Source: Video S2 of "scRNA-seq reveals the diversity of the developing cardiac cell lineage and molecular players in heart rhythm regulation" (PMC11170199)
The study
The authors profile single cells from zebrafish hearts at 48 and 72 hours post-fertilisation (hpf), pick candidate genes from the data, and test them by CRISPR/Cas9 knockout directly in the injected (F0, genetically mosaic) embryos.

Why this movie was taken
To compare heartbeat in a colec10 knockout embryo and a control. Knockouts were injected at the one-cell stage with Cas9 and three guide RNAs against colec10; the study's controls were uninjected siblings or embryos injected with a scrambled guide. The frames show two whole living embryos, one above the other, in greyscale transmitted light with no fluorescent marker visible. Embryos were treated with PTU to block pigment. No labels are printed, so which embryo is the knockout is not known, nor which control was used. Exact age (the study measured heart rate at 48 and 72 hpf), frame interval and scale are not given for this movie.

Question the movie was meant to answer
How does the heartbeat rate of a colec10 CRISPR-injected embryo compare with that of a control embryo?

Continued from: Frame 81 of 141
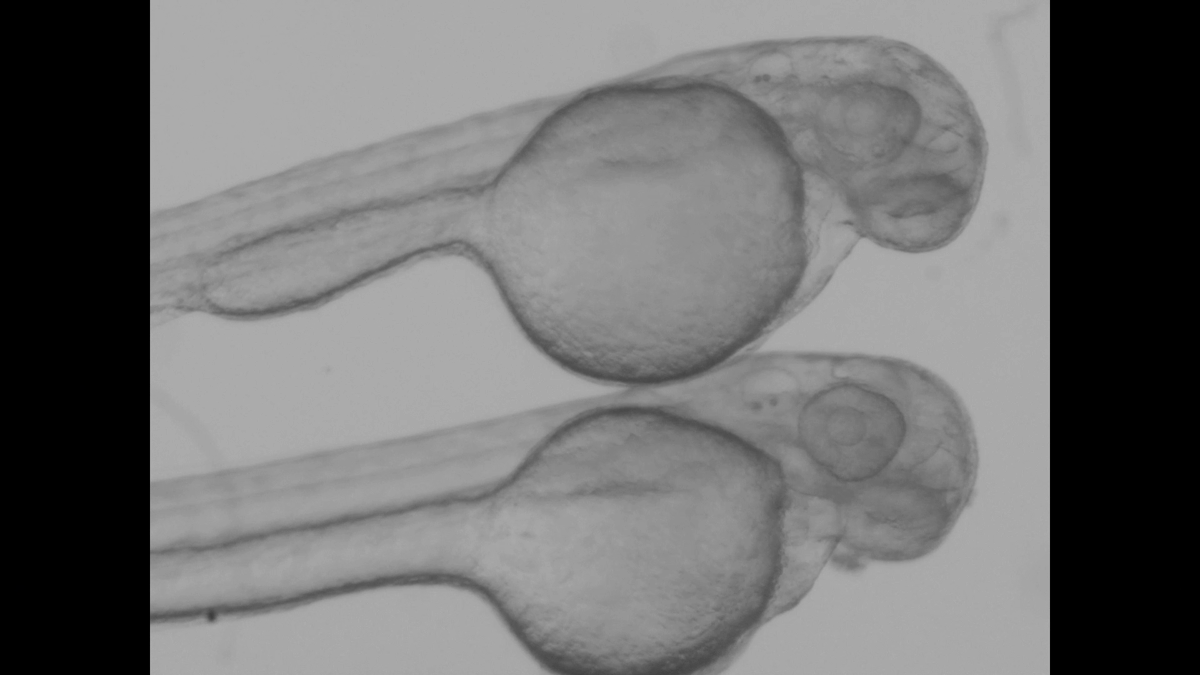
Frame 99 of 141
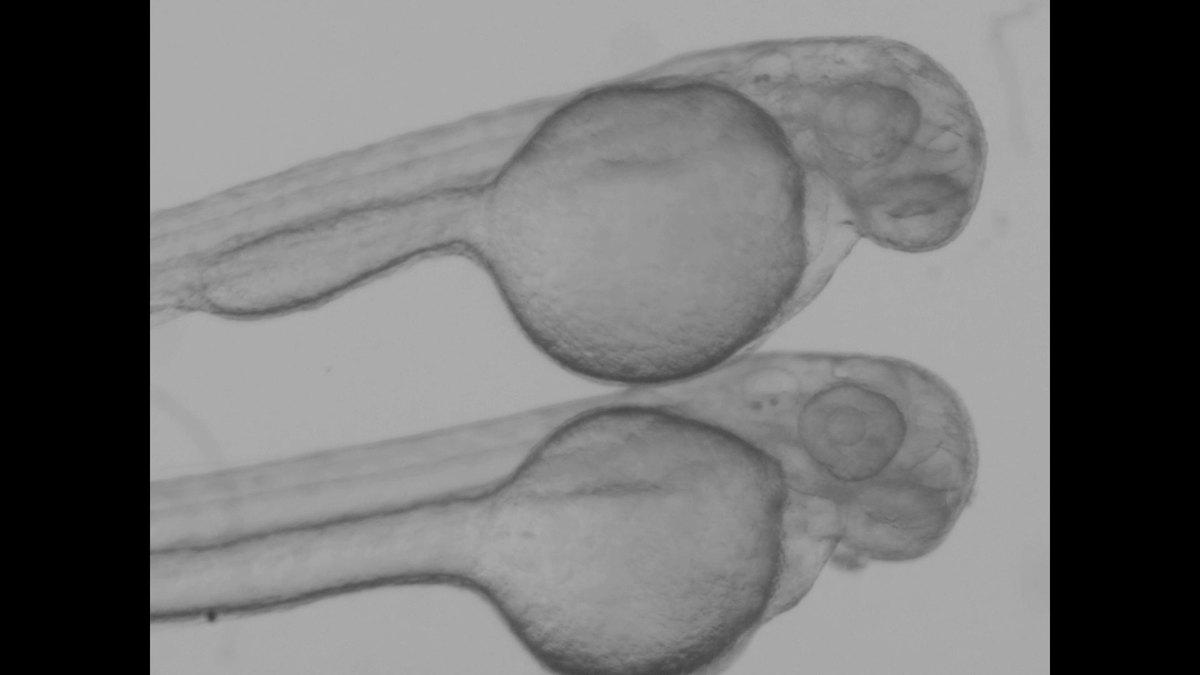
The lower embryo's heart goes through about one more beat and ends with its ventricle emptied. The atrium darkens with blood until about frame 86 and clears by frame 91, as the ventricle's rounded lower wall drops beside the yolk. The ventricle then shortens from about frame 93. At frame 99 only a small dorsal profile remains, with the atrium darkening again below it. The filling near frame 88 is about 15 frames after the one near frame 73, so the pacemaker looks steady.

Speckles stream over the yolk while the ventricle shortens and almost stop while the atrium contracts. Venous return is thus pulsed by the heart, probably because the contracting atrium holds back inflow and then draws blood in as it relaxes.

The upper heart finishes its contraction and rests. Its ventricle draws in between about frames 81 and 88 and its atrium reopens to a rounded profile. From then to frame 99 both chambers are nearly still, and the outer wall changes from a long oblique line to a smoother curve closer to the yolk. No atrial contraction has started by frame 99, while the lower heart has already fitted in a complete beat.

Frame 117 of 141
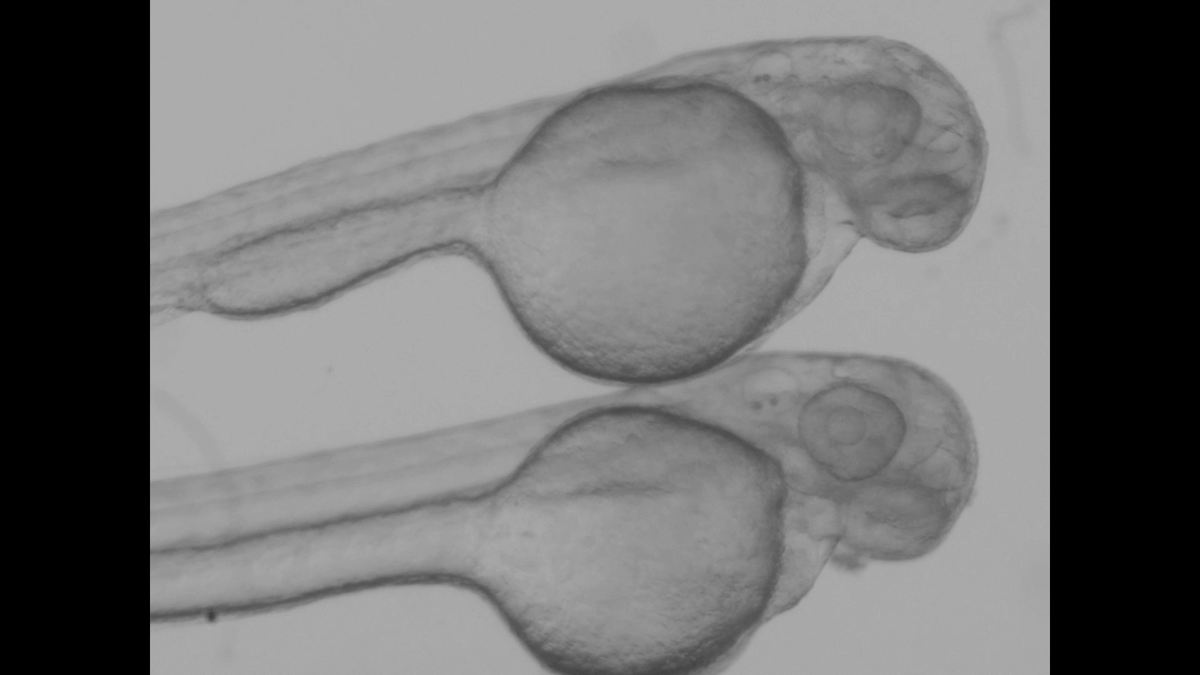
The lower embryo's heart goes through about one more beat. The atrium, already dark at frame 99, clears between about frames 102 and 106 as the ventricle fills and its rounded lower wall drops beside the yolk. The ventricle then draws up while blood streams over the yolk, and by frame 117 the ventricle is emptied and the atrium beneath it is dark and about to contract. The filling near frame 103 comes about 30 frames after the one near frame 73, which is two cycles, so no beat is missed.

The upper heart makes one beat. It begins near frame 101, when the atrium narrows and the dorsal chamber swells away from the yolk, with the atrium reduced to a creased strip by about frame 106. The ventricle then draws in from about frame 107 to frame 114 as the atrium reopens. At frame 117 both chambers are nearly still.

This onset is about 26 frames after the one near frame 75. The upper heart has therefore kept the same long interval through several beats, about 1.7 times that of the lower heart. The contraction itself takes a similar number of frames in both, so the extra time is mostly rest.

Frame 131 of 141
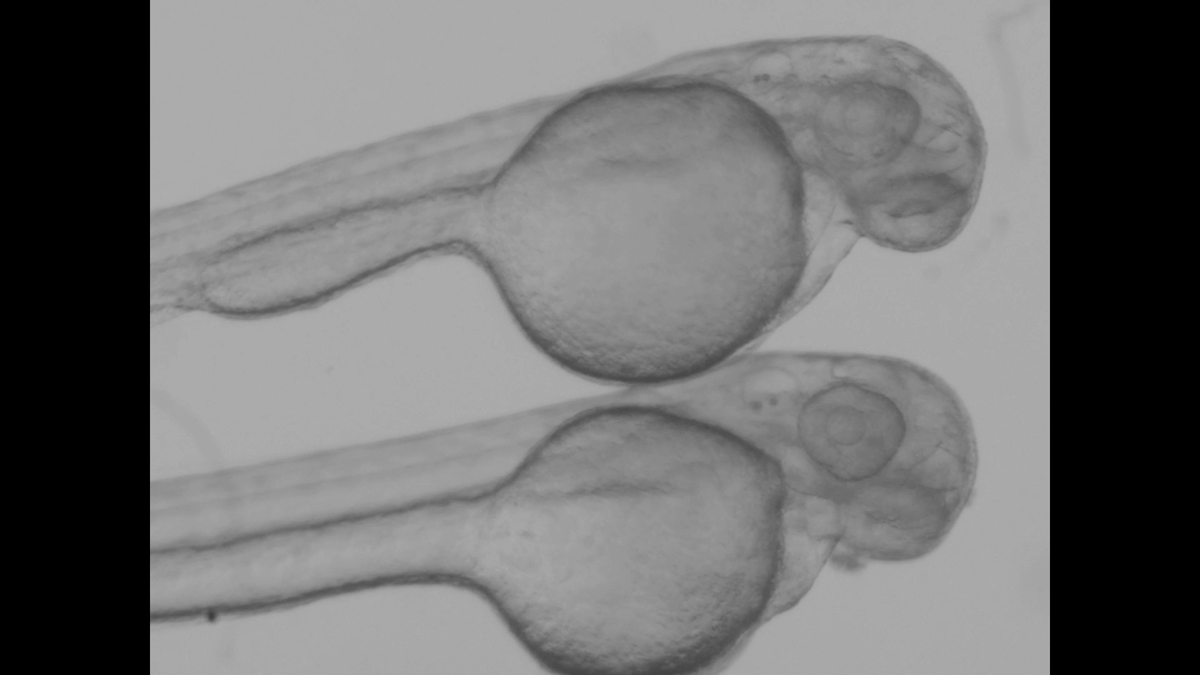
The lower embryo's heart goes through about one more beat and ends with its ventricle emptied and its atrium full. The atrium clears from about frame 117 to 121 while the ventricle fills, its rounded wall lowest at about frames 121 to 123. The ventricle then shortens until about frame 130, with speckles streaming over the yolk into the atrium. By frame 131 the dark, grainy ventral space beneath the small dorsal profile is an atrium holding returned blood. Frame 99 showed an earlier point of the same phase two cycles before, so impulses still arrive steadily.

The upper heart rests until about frame 127, its atrium rounded and its outer wall hardly moving. It then starts another beat. The atrium narrows from about frame 128, and by frame 131 the ventricle has swelled well away from the yolk, its outer wall slanting toward the head. This is the change in the slant of the line, and it reflects filling of the ventricle.

This onset comes about 27 frames after the one near frame 101. Successive upper intervals differ by only about a frame, so the slow rhythm is regular.

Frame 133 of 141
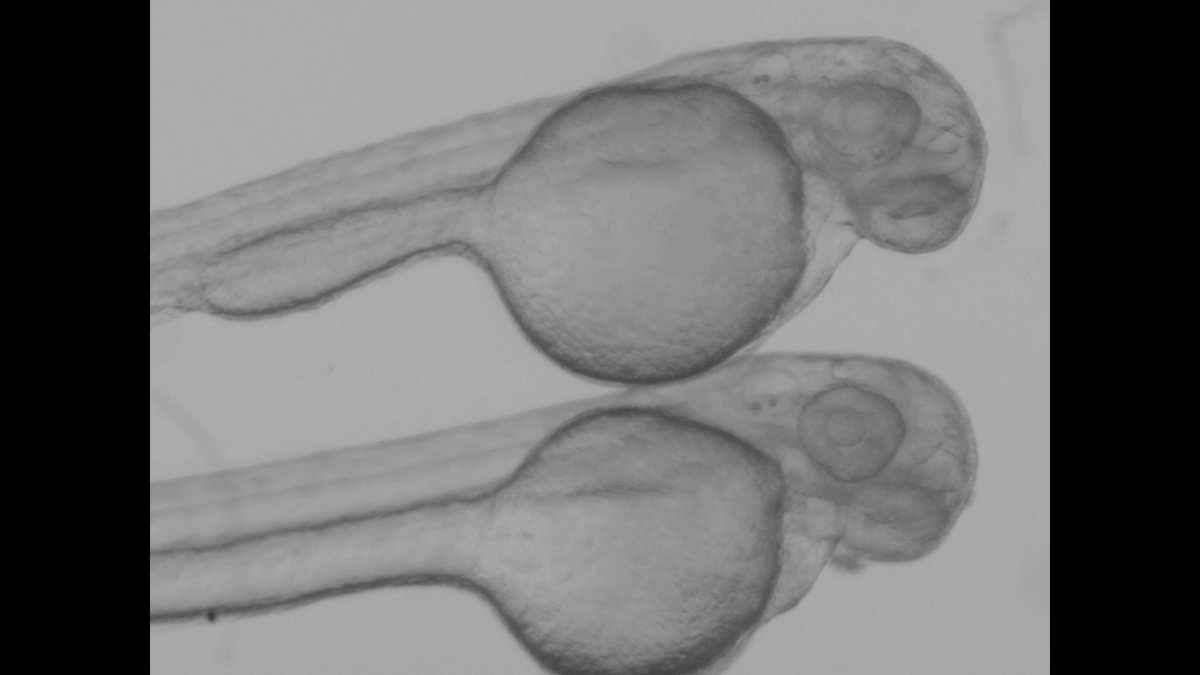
The lower embryo's atrium (probable identity of the ventral chamber) begins to contract. At frame 131 it is dark with blood beneath the small, emptied ventricle. By frame 133 it has started to clear, and the dorsal tissue above it looks grainier and darker, as expected if blood cells are crossing into the ventricle. The ventricle's rounded lower wall is not yet visible, so filling has only just begun. Filling also began near frame 118, about 15 frames earlier, so the phase fits a steady pacemaker. The pale patch between heart and head does not change and belongs to neither chamber.

The upper heart changes more over these two frames. Its atrium, still fairly smooth at frame 131, is squeezed into a dark, creased strip along the yolk by frame 133, while the ventricle stays swollen with its wall slanting toward the head. The creasing probably reflects a thin atrial wall folding around a lumen that has passed its blood forward.

Both atria are thus contracting at nearly the same moment here, by coincidence. The lower heart has taken about seven cycles to get here since its filling near frame 26, the upper only four since its onset near frame 22.

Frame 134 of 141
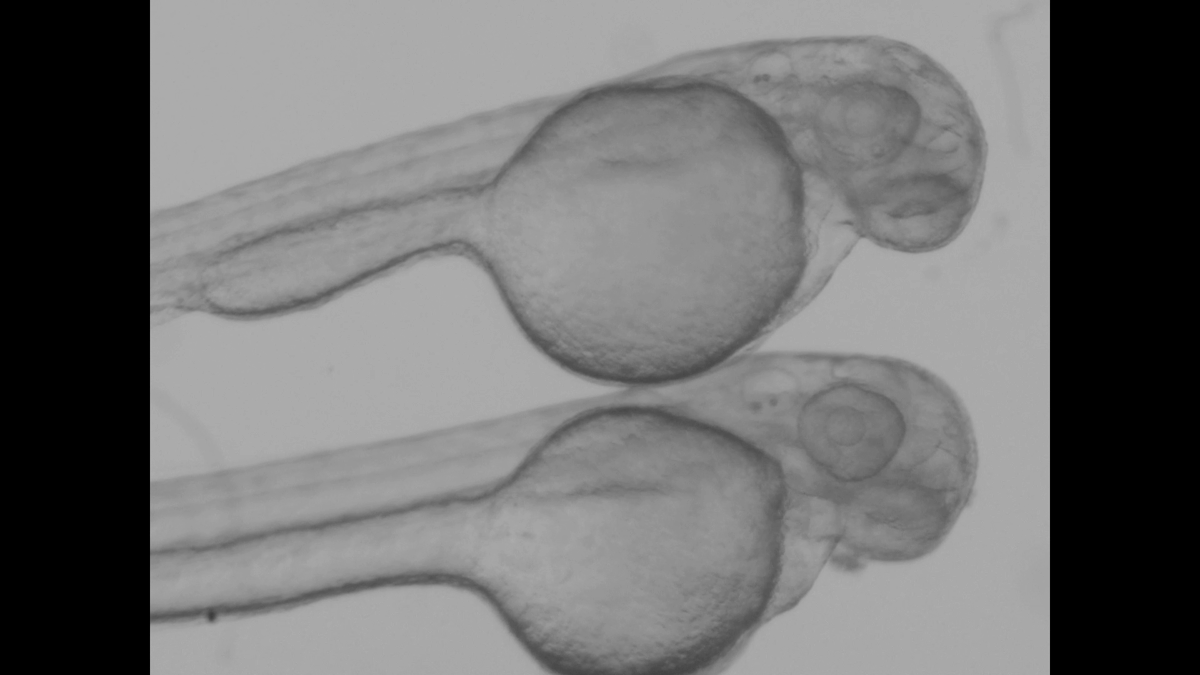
The lower embryo's heart is passing blood from atrium to ventricle. In this one frame the ventral chamber, probably the atrium, becomes paler, and the dorsal chamber, probably the ventricle, becomes darker and wider, its edge reaching further toward the head. This is the direction expected when atrial contraction drives blood cells into a relaxed ventricle. The pale patch beside the heart looks marginally narrower only because the swelling ventricle covers more of its edge.

Small bumps along the front of the yolk are more distinct again. They could be blood cells near the inflow, but a small focus change would also sharpen yolk texture.

A similar early filling stage was present near frame 73, about 60 frames back, or four cycles of about 15, so the phase still fits steady pacing.

In the upper embryo, the atrium is near its most contracted, a creased strip along the yolk, and the ventricle is just starting to draw in from its widest profile. One frame is too short to show more, but the state matches the one about 26 frames earlier, near frame 107, and keeps the upper heart on its slower cycle.

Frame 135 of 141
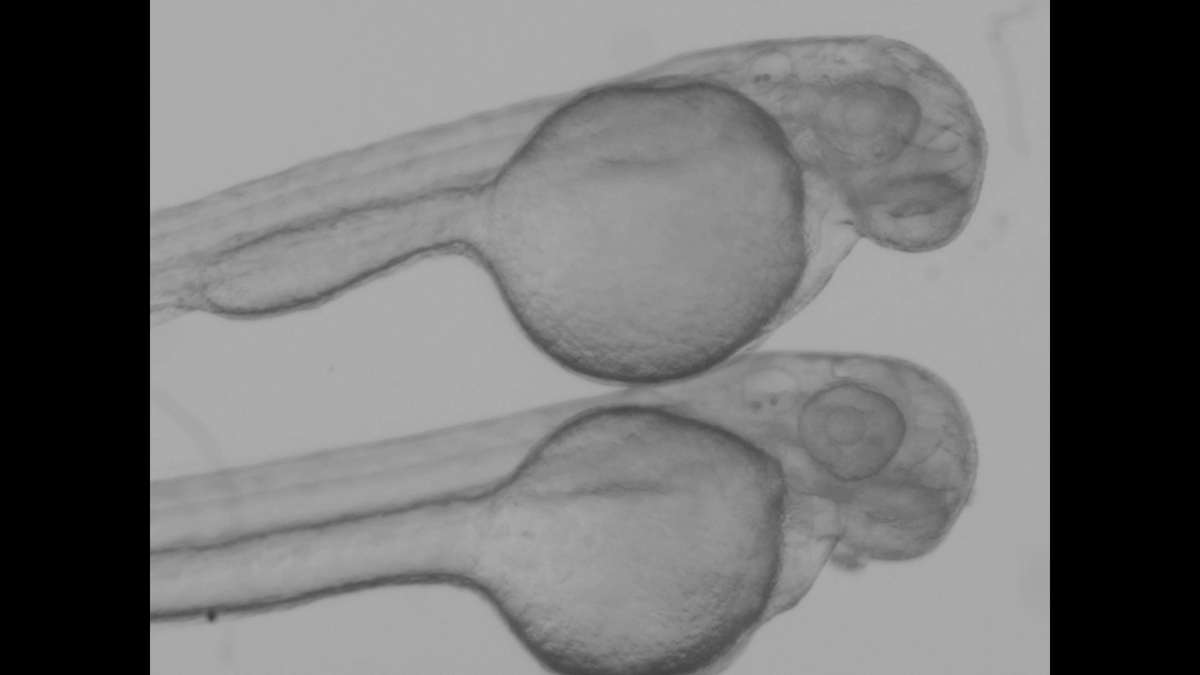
The lower embryo's ventricle (probable identity of the dorsal chamber) continues to fill from the atrium. Its lower margin reaches further down beside the yolk as a faint band, and the tissue above is dark and grainy with what are probably blood cells, while the ventral chamber becomes paler as it empties. The trunk, yolk and eye keep almost still, so a body twitch is not the cause.

This is the second step in the same direction, which favours real filling over frame-to-frame variation. Atrial myocytes are shortening while the ventricular wall is still relaxed and being unfolded. No smooth, rounded outline is visible yet. With steady pacing, a full ventricle would be due around frames 136 to 138, about 61 frames after the full state at frames 75 to 77.

In the upper embryo, the heart is at the turn from atrial to ventricular contraction. The ventricle has drawn in slightly from its widest profile, and the atrial strip, still creased along the yolk, is a little wider than at frame 134. The atrium is therefore probably starting to relax as the ventricle takes over.

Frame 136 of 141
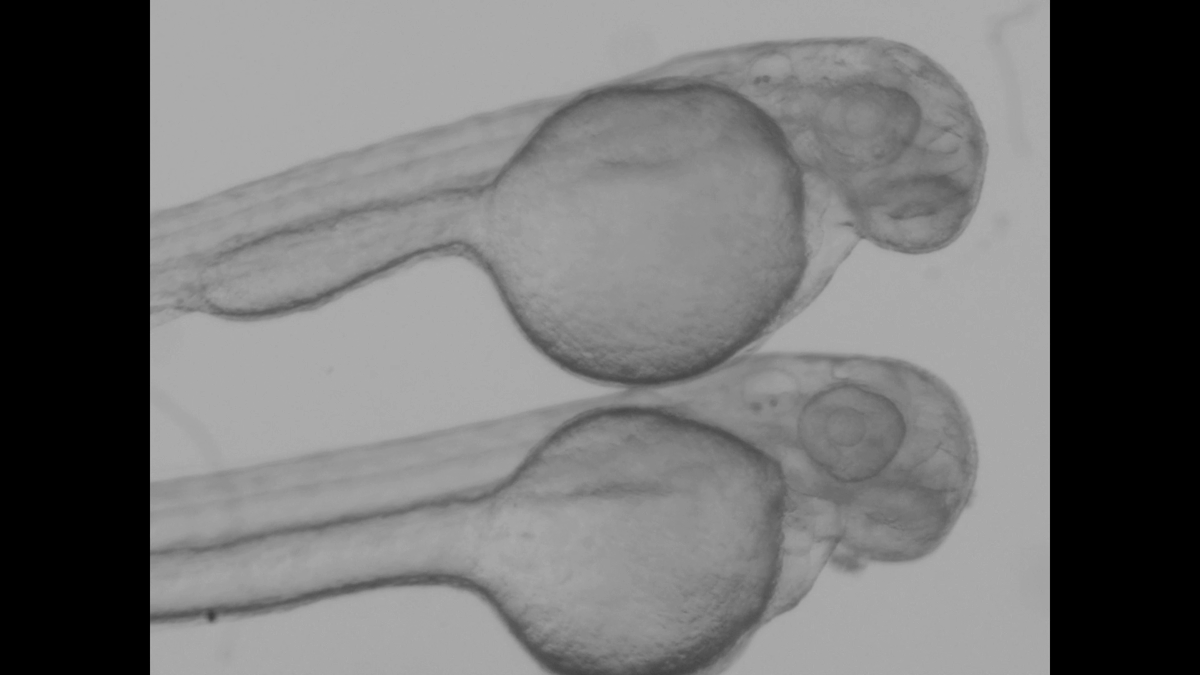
The lower embryo's ventricle (probable identity of the dorsal chamber) is filling fast, and this frame gives the clearest step of the change that began at frames 133 to 135. Its lower wall drops further beside the yolk and becomes a smooth, rounded band. A paler space opens above it, and the grainy folded tissue stays nearer the hindbrain. The whole field jumps slightly here, but by far less than the wall moves, so the filling is real. The atrium below has become pale, as expected after it has pushed its blood forward.

The narrower pale patch toward the head is the swelling ventricle covering its edge, not a second chamber shortening. The outline arrives at the time predicted from the full state at frames 75 to 77, supporting steady pacing at about 15 frames per beat.

In the upper embryo, the heart is doing the opposite. Its ventricle is drawing in and its atrium is widening from the creased strip of frames 133 to 135. The slight jump of the field adds to the shift in this frame, but the trend over the previous frames is the heart's own.

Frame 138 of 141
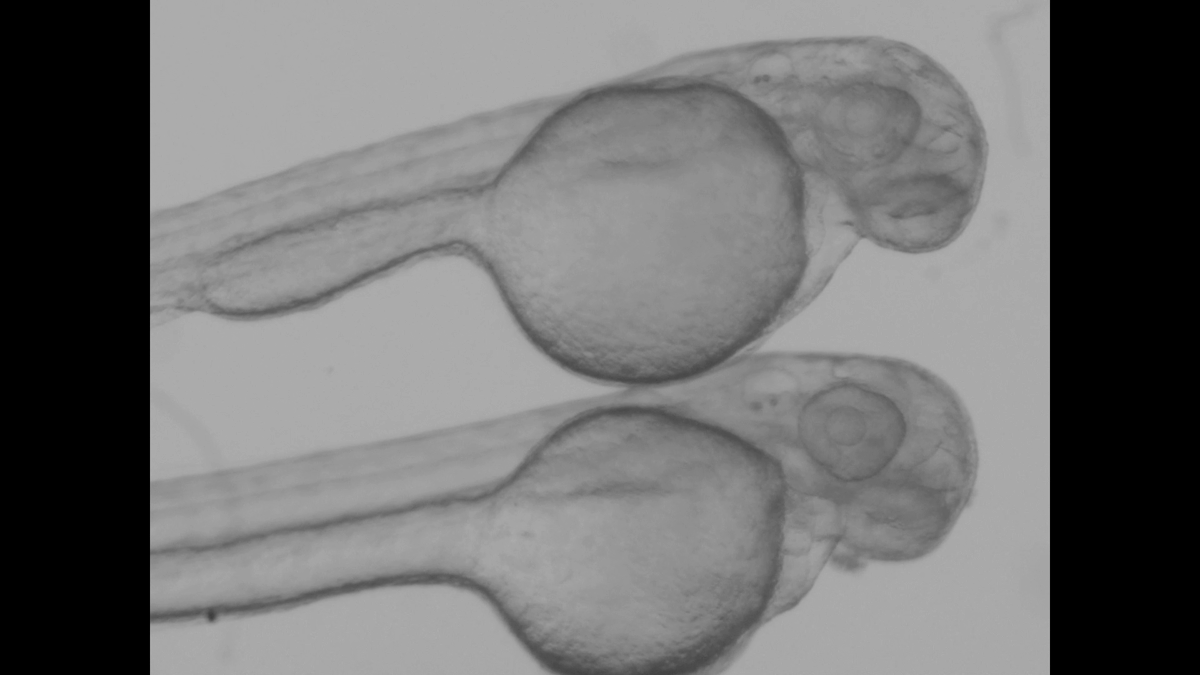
The lower embryo's ventricle (probable identity of the dorsal chamber) is full, having completed the filling that began around frame 133. Its rounded lower wall, already low at frame 136, moves hardly any further but becomes crisper beside the yolk. The grainy folds above it have largely given way to a clear, pale space, as expected if incoming blood stretches the relaxed wall smooth, though sharper focus could add to the effect. Speckles on the yolk begin to stream again at frames 137 to 138, probably as the emptied atrium starts to relax and take in venous blood.

The filled state lies 61 frames after the one at frame 77, or four cycles of about 15, which again argues against a dropped beat.

In the upper embryo, the ventricle keeps drawing in toward the yolk and the atrium is rounded again, with fine dark lines where the two chambers meet. The upper ventricle is thus emptying while the lower one is full, so the two hearts, which contracted their atria together near frame 133, are now separating again in phase because their cycles differ in length.

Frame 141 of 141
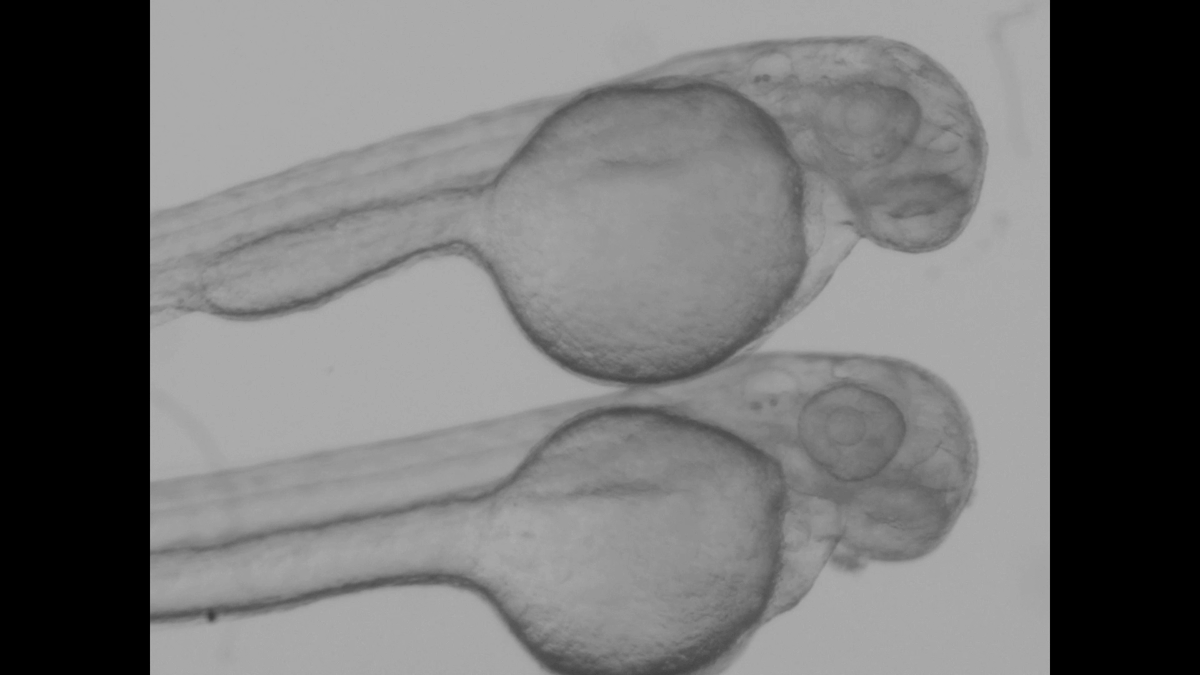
The lower embryo's ventricle (probable identity of the dorsal chamber) starts another contraction as the movie ends. Full at frame 138, its rounded lower wall then draws up toward the hindbrain and loses its crisp edge, and by frame 141 a smaller, rounder profile sits against the yolk. Blood streams over the yolk and darkens the atrium below, so atrial refilling has begun.

Nine ventricular fillings fall within the movie, from near frame 11 to near frame 134, at an average spacing of 15.3 frames and with no missed beat.

In the upper embryo, the ventricle finishes drawing in and the atrium is rounded, so the heart is entering its rest. The static dark wedge near the head is not part of it. Five upper beats began within the movie, near frames 22, 49, 75, 101 and 128, at an average spacing of 26.4 frames. The upper heart thus beats at about 58% of the lower heart's rate, regularly and with each atrial contraction followed by a ventricular one. Neither embryo is identified as the knockout, so the difference cannot by itself be assigned to loss of colec10.

